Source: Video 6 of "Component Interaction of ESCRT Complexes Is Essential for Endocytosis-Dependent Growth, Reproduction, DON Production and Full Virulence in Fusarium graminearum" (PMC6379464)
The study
The authors examine the ESCRT complexes, protein assemblies known from yeast to sort ubiquitinated membrane proteins for delivery to the vacuole, in the filamentous fungus that causes head blight of wheat. They test which components bind each other, delete individual genes, and tag the proteins to see where they are in the cell.

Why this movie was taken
It is one of six movies, each following a different GFP-tagged ESCRT component. Here it is FgVps20, an ESCRT-III subunit, fused at its C-terminus to GFP, driven by its native promoter and introduced into the matching gene deletion mutant. One septate cell, apparently a conidium (asexual spore), is shown as a single overlay panel. Green: FgVps20-GFP. Red: apparently FM4-64, a lipophilic dye that enters membranes and is taken up by endocytosis; yellow: overlap of green and red. Grey: apparently transmitted light (DIC). Confocal microscopy; the printed clock runs from 0 to about 115 s. Scale bar 10 µm.

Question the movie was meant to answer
Where in the cell is FgVps20-GFP, how does it relate to the dye-labelled membranes, and does its distribution change over time?

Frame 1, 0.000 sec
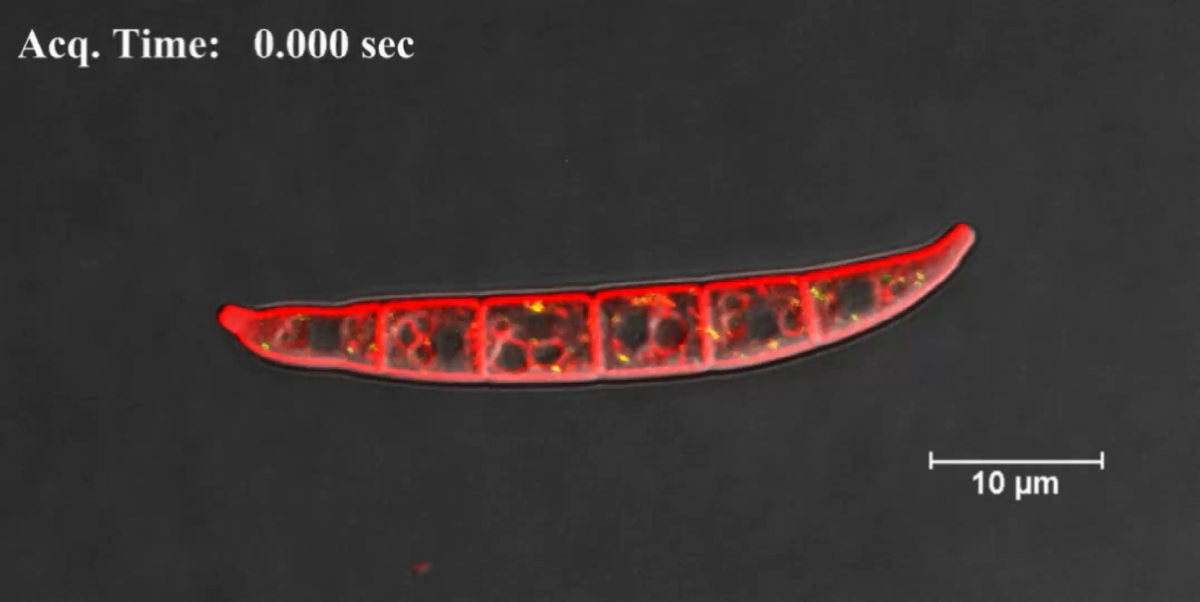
This conidium of *Fusarium graminearum* is divided by five septa into six compartments, each with its own vacuoles and endosomes. In yeast, plasma membrane proteins marked with ubiquitin are endocytosed and passed along the ESCRT complexes on endosomes. Vps20, recruited by ESCRT-II, starts assembly of the Snf7 filament that helps bud cargo into the endosome lumen. The ATPase Vps4 then takes the filament apart, and the multivesicular endosome fuses with the vacuole. Vps20 should therefore sit on endosomes only transiently, cycling with a cytosolic pool. Here FgVps20-GFP is the only copy of the protein, at native expression, so the movie asks which membranes it occupies and whether those move.

At time zero the endocytic route is already loaded: the dye, apparently FM4-64, marks the cell periphery and septa but also small internal bodies and rings around unstained lumens, most likely vacuoles. Uptake thus began before filming. Each compartment also holds one round body about 2 µm across with no dye ring and no GFP. These are probably the nuclei: in this fungus, several nuclei per conidial compartment are reported as a mutant defect (PMC4336942). FgVps20-GFP is concentrated in small puncta and short clusters in the cytoplasm, many near the cell cortex, septa or vacuole-like rings, rather than lining the plasma membrane or filling vacuoles. Most puncta overlap with dye, which fits endosomes, probably late ones, though overlap at this resolution cannot prove a shared membrane. A single frame cannot show their movement.

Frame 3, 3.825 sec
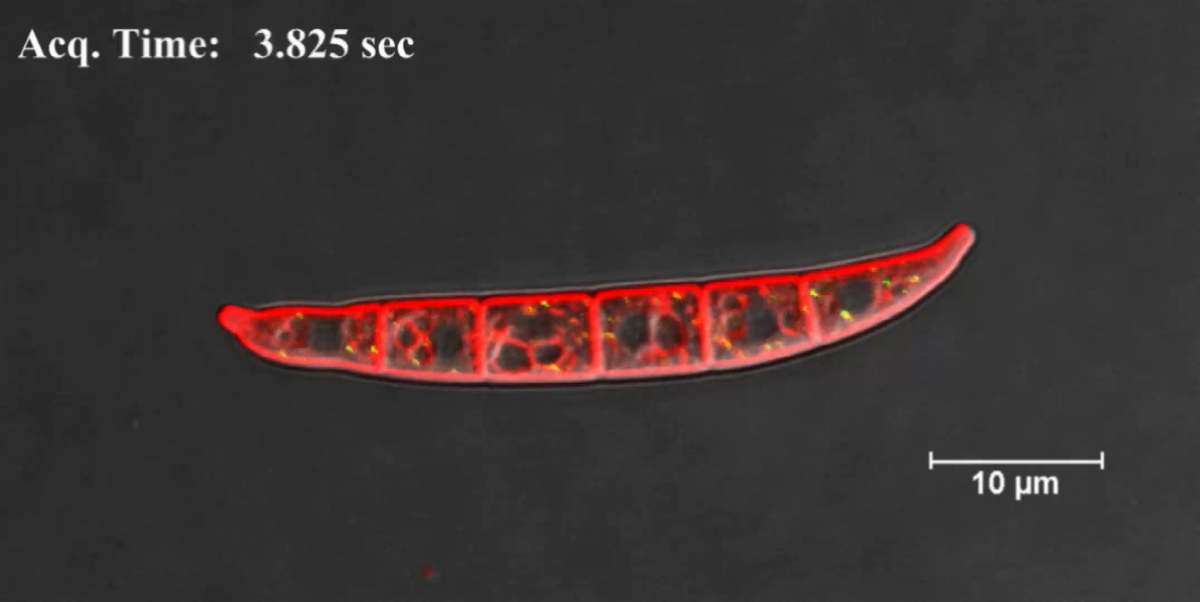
FgVps20-GFP is carried on mobile compartments: within 3.8 s many puncta have changed place, while the septa and most of the large vacuole-like rings have hardly moved. In the third compartment from the blunter end, the bright cluster beneath the cortex has given way to smaller, separate puncta. In the next compartment, an elongated subcortical cluster has gone along with its dye-stained material. Loss of both signals together suggests that whole endosomes moved or left the focal plane, rather than Vps20 simply coming off a stationary membrane.

In other filamentous fungi, kinesin-3 and dynein carry early endosomes along microtubules at micrometres per second, fast enough to cross a compartment in this interval. Motor transport is therefore plausible here, but the gap is too long to match individual puncta or distinguish directed runs from diffusion. In yeast, ESCRT-III assemblies also turn over within seconds to tens of seconds, so some GFP changes could reflect Vps20 recruitment or release.

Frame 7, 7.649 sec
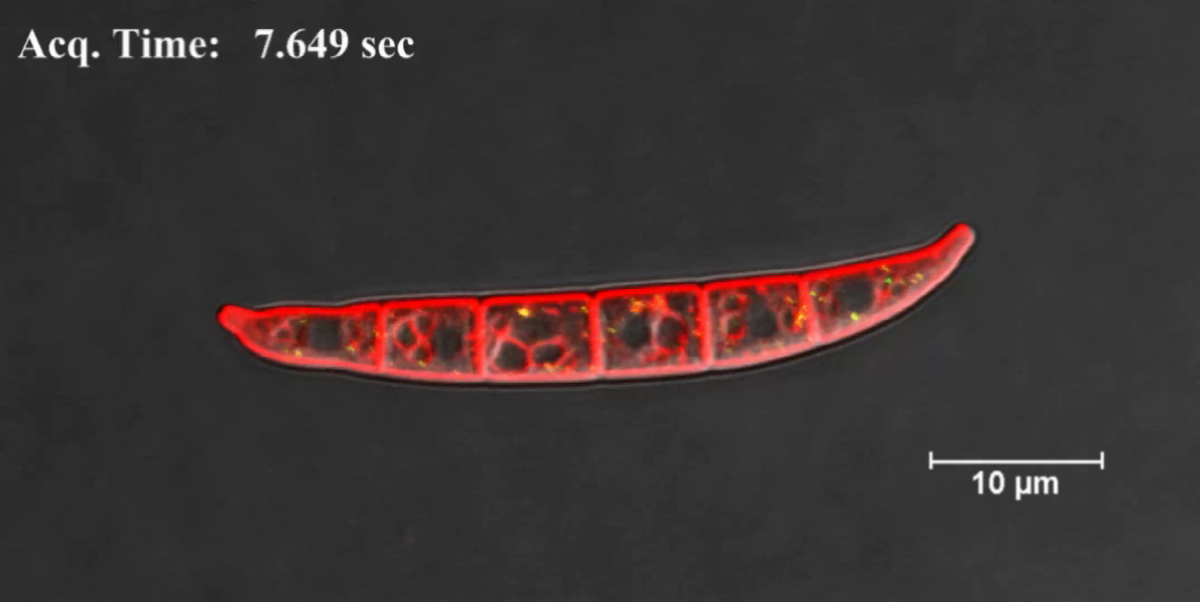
FgVps20-positive endosomes keep redistributing within compartments, now producing local gatherings. In the third compartment, a compact, brighter spot occupies the subcortical cytoplasm where scattered puncta lay before. In the fourth, a cluster rich in both FgVps20-GFP and dye has appeared between the cortex and the ring-free body that is probably the nucleus. In the fifth, the puncta along one flank have largely gone, while others now line the septum bordering the last compartment, beside a small vacuole-like ring.

Because dye-stained membrane accumulates along with GFP in the fourth compartment, arrival of endosomes, from the side or from another focal depth, explains this better than recruitment of Vps20 alone. Nuclei and large vacuoles barely shift, so bulk cytoplasmic flow or drift of the conidium is an unlikely cause; they probably confine endosomes to the narrow cytoplasm around them. Such crowding could precede fusion between endosomes or with a vacuole, but neither is resolved here, and the vacuole lumens remain free of obvious GFP.

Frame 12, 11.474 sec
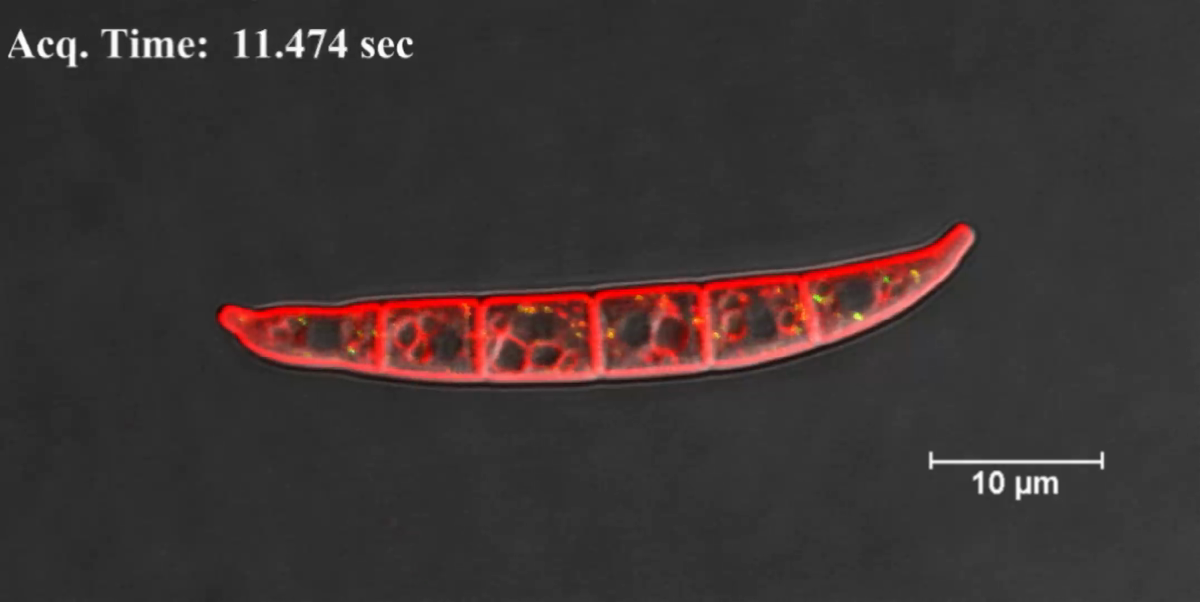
The local gatherings of FgVps20-positive endosomes prove short-lived: they break up within one 3.8 s interval. In the third compartment the compact subcortical spot is replaced by a short row of smaller puncta, with others now near the septum shared with the fourth compartment. There, the cluster between cortex and nucleus has thinned in both FgVps20-GFP and dye. Such quick dispersal suggests that these endosomes had bunched or tethered loosely, and weakens the idea that the crowding led to stable fusion; focal-plane changes remain possible.

Other endosomes stay near the same place. A punctum between the fourth compartment's nucleus and the third's septum has been there since 3.8 s, and a bright spot between the sixth's nucleus and its cortex has been there since the start. Both were probably held or confined. Low in the third compartment, the small dye-lined loops seen since the start are clearer, probably small vacuoles, while the FgVps20-GFP that lay beside them has faded.

In the sixth compartment, several puncta show more GFP relative to dye than elsewhere. They may be endosomes the dye has barely reached. Movement between channel exposures could separate the signals of a fast endosome, but hardly those of the spot that stays put.

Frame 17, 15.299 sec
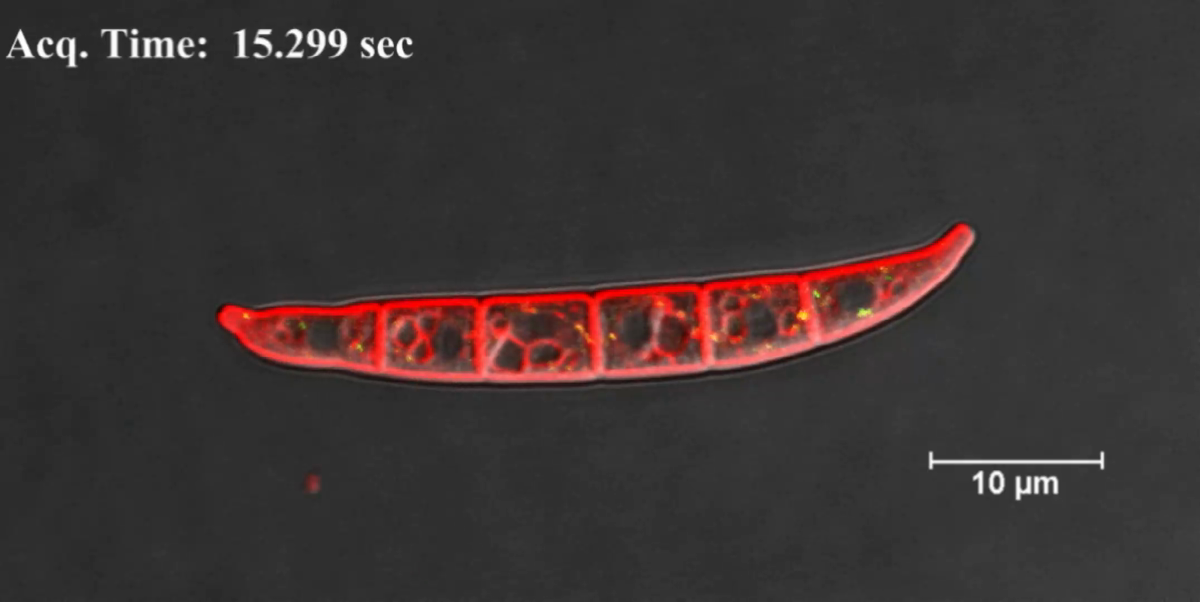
FgVps20-positive endosomes now gather toward septa in two compartments, while nuclei and large vacuoles stay put. In the third compartment, the subcortical row has thinned and a slanting string of FgVps20-GFP and dye-positive puncta runs toward the septum shared with the fourth. In the fifth, a bright double-labelled cluster abuts the septum facing the sixth, where signal has been present since 7.6 s, and other faint puncta lie along the lower flank. The third compartment's string could be endosomes travelling along a shared track, probably a microtubule, or simply lining the narrow cytoplasm there; one sample every 3.8 s cannot distinguish these. No puncta can be seen crossing a septum, so the clusters need not reflect exchange through septal pores.

In the sixth compartment, puncta toward the tapered tip have faded or left focus, while a GFP-rich group persists between the nucleus and the cortex. The small dye-lined ring low in the third compartment also remains, favouring a small vacuole over a fleeting endosomal profile.

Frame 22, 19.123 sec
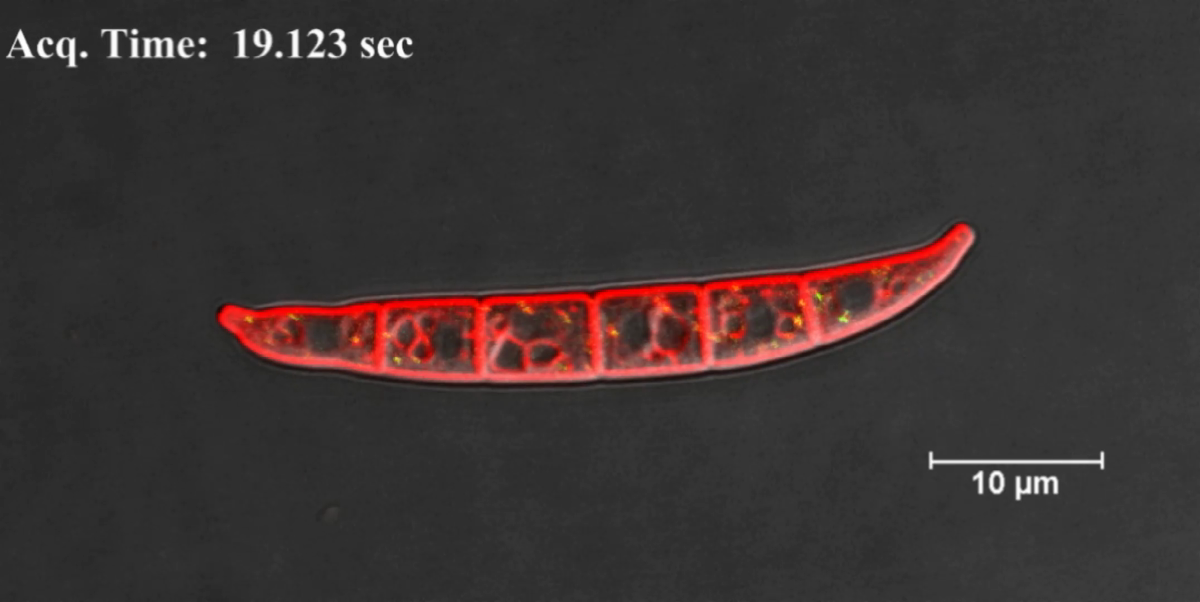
The FgVps20-positive endosomes keep regrouping around nuclei and vacuoles that stay in place. In the fifth compartment, the double-labelled cluster at the septum has separated into at least two groups, one still near the septum and one against the small vacuole-like ring beside it. This again suggests loosely gathered endosomes rather than one fused body. Contact with the ring would suit delivery to a vacuole, but no GFP appears in its lumen. The slanting string in the third compartment has dispersed, so if it marked a track, its traffic was brief. Across the septum, the double-labelled punctum in the fourth compartment has stayed within about 0.5 µm since 3.8 s. It was therefore not supplied by the string, and is probably tethered or held in the gap between septum and nucleus.

In the sixth compartment, the GFP-rich group now lies about 1 µm nearer the septum, if it is the same one. Its relatively low dye signal has persisted over several samples, which makes a channel-timing offset a less likely explanation and favours endosomes poorly reached by the dye or carrying more Vps20.

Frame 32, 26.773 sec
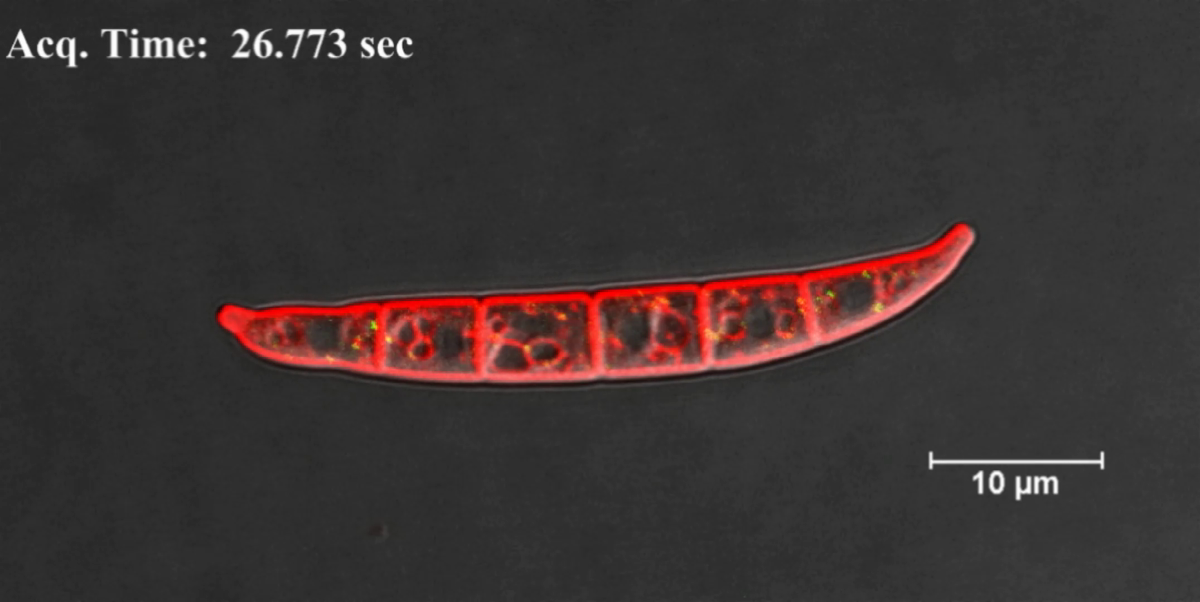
The vacuole-side gatherings turn over again without any visible delivery of FgVps20-GFP into a lumen. In the fifth compartment, the double-labelled cluster touching the small vacuole-like ring lasts through the sample at 22.9 s, then disperses or leaves focus by 26.8 s; the ring remains, free of obvious GFP. This favours transient docking over fusion, although Vps20 would normally be released before fusion, so an empty lumen cannot exclude it. At the opposite septum, next to the fourth compartment, a smaller group has been present in every sample since 11.5 s and is now broader. It is therefore held far longer than its neighbours.

In the third compartment, FgVps20-GFP now sits against the oval vacuole at both 22.9 and 26.8 s. In the fourth, the group that had waited beside the third's septum is gone, and a dye-stained spot appears within the outline of the ringed vacuole, either inside it or on membrane above or below. A bright, GFP-rich, dye-poor spot also appears near the first compartment's inner septum and stays for both samples, so such bodies are not peculiar to the sixth.

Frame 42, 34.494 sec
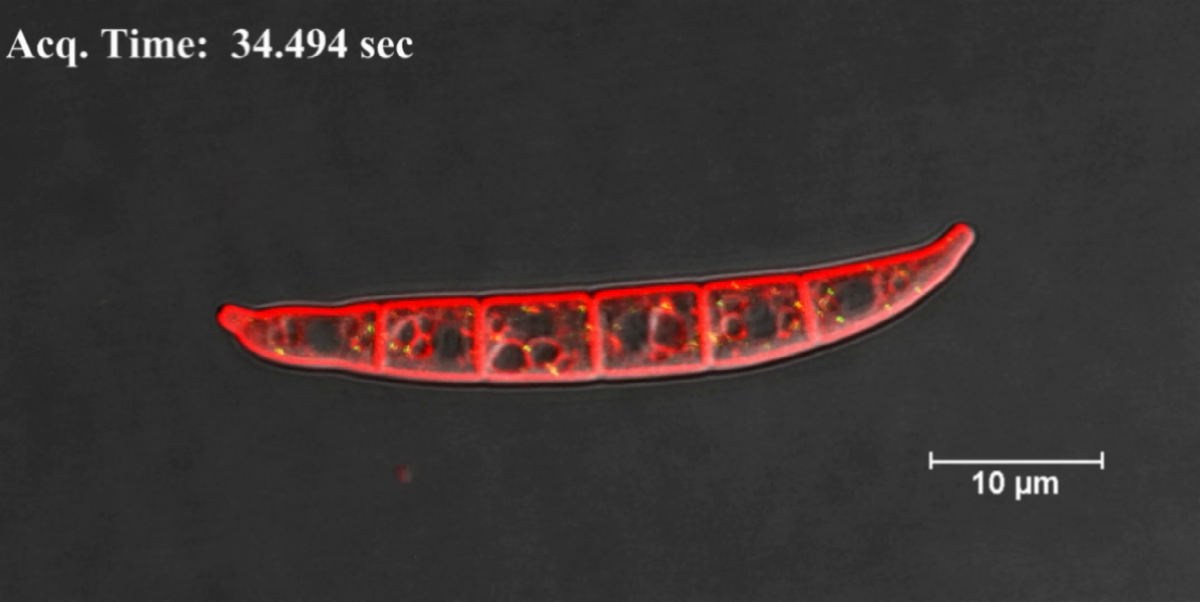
A few FgVps20-positive bodies stay put while most others keep moving. In the third compartment, double-labelled signal remains at the contact between the oval vacuole and its neighbour in every sample from 22.9 to 34.5 s, so this association lasts at least 11.5 s. It may be an endosome tethered to vacuole membrane or trapped in the narrow gap between the vacuoles; successive endosomes replacing one another there cannot be excluded. Neither lumen gains obvious GFP. The group at the fifth's septum with the fourth also persists, now about 23 s at one place, as does the GFP-rich spot at the first compartment's inner septum. In yeast, ESCRT-III likewise forms small mobile spots and larger, less mobile ones beside the vacuole (PMC5665648), so two such populations could exist here too.

Elsewhere contacts are shorter. In the fourth compartment, a bright double-labelled cluster occupies the corner between the large vacuole and the fifth's septum at 30.6 s, then disperses or leaves focus by 34.5 s, as a new streak appears below the third's oval vacuole. The dye-stained spot within the large vacuole's outline shifts slightly and then disappears without obvious GFP, so it was mobile or passed out of focus.

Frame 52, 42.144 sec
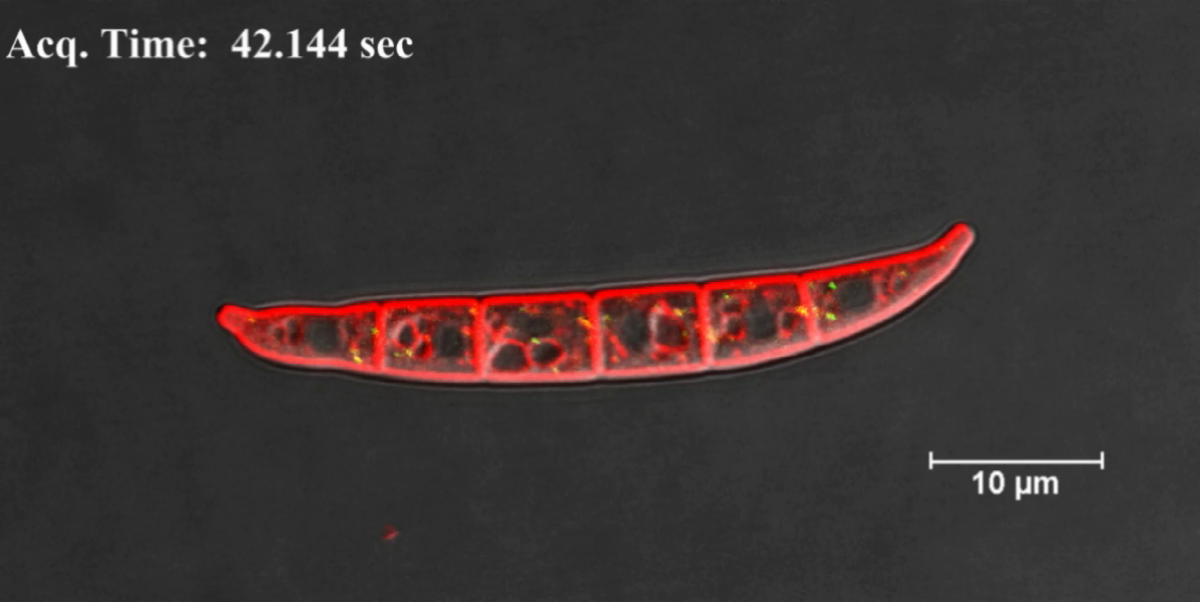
The long-lived FgVps20-GFP signal at the third compartment's oval vacuole appears to have slipped along the membrane rather than leaving it. By 38.3 s it sits about half a micrometre away on the vacuole's inward-facing surface, and it is still there at 42.1 s. If it is the same body, trapping between the two vacuoles cannot explain the contact, and tethering to the oval vacuole becomes more likely. It also looks richer in GFP relative to dye, because dye fell by about a third while GFP hardly changed. That points to less dye-stained membrane in focus, or a different endosome, rather than added Vps20.

The streak below that vacuole has shrunk, while a slanting double-labelled string has returned beside the septum with the fourth compartment. Its recurrence there makes a repeatedly used route or a confined cytoplasmic channel plausible. In the fifth compartment, a GFP-rich spot beside the small vacuoles near the fourth's septum has kept its place since 30.6 s. In the sixth compartment, dye-poor, GFP-rich spots stand out between the nucleus and the fifth's septum as puncta toward the tip fade. The large vacuole lumens still show no obvious GFP.

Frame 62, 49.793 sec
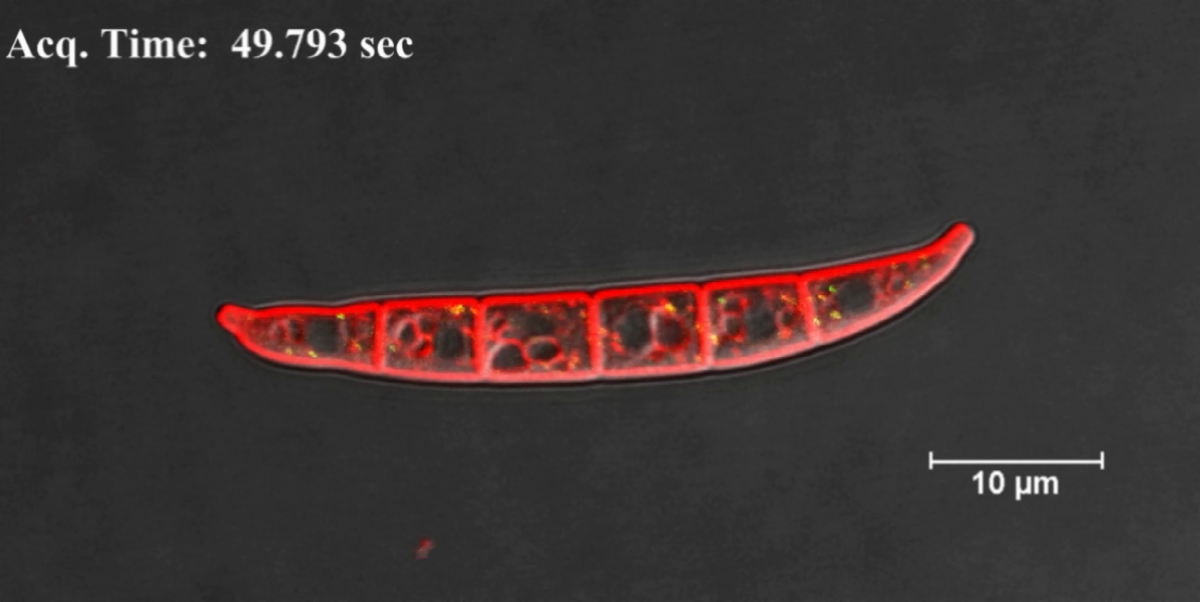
The long association of FgVps20-GFP with the third compartment's oval vacuole ends: the signal seen there from 22.9 to 42.1 s is gone by 46 s, so any tether lasted roughly 19 s. A double-labelled spot lies below the same vacuole at 46 s, but a streak was already there from 34.5 s, so it need not be the departed endosome. The vacuole keeps its size and its lumen stays free of obvious GFP, which favours detachment, though fusion following Vps20 release would look similar.

Gathering continues elsewhere. In the second compartment, puncta beneath the small vacuoles persist at 46 s, then thin by 49.8 s as a bright double-labelled cluster forms under the opposite cortex, near the third's septum. In the fourth, signal at the large vacuole's cortical edge, present since 34.5 s, brightens and becomes more evenly double-labelled. The fifth's small group at the fourth's septum has now lasted about 38 s. In the sixth, GFP-rich spots persist beside the nucleus while the few puncta toward the tip overlap more with dye, so endosomes within one compartment differ in how much dye they carry.

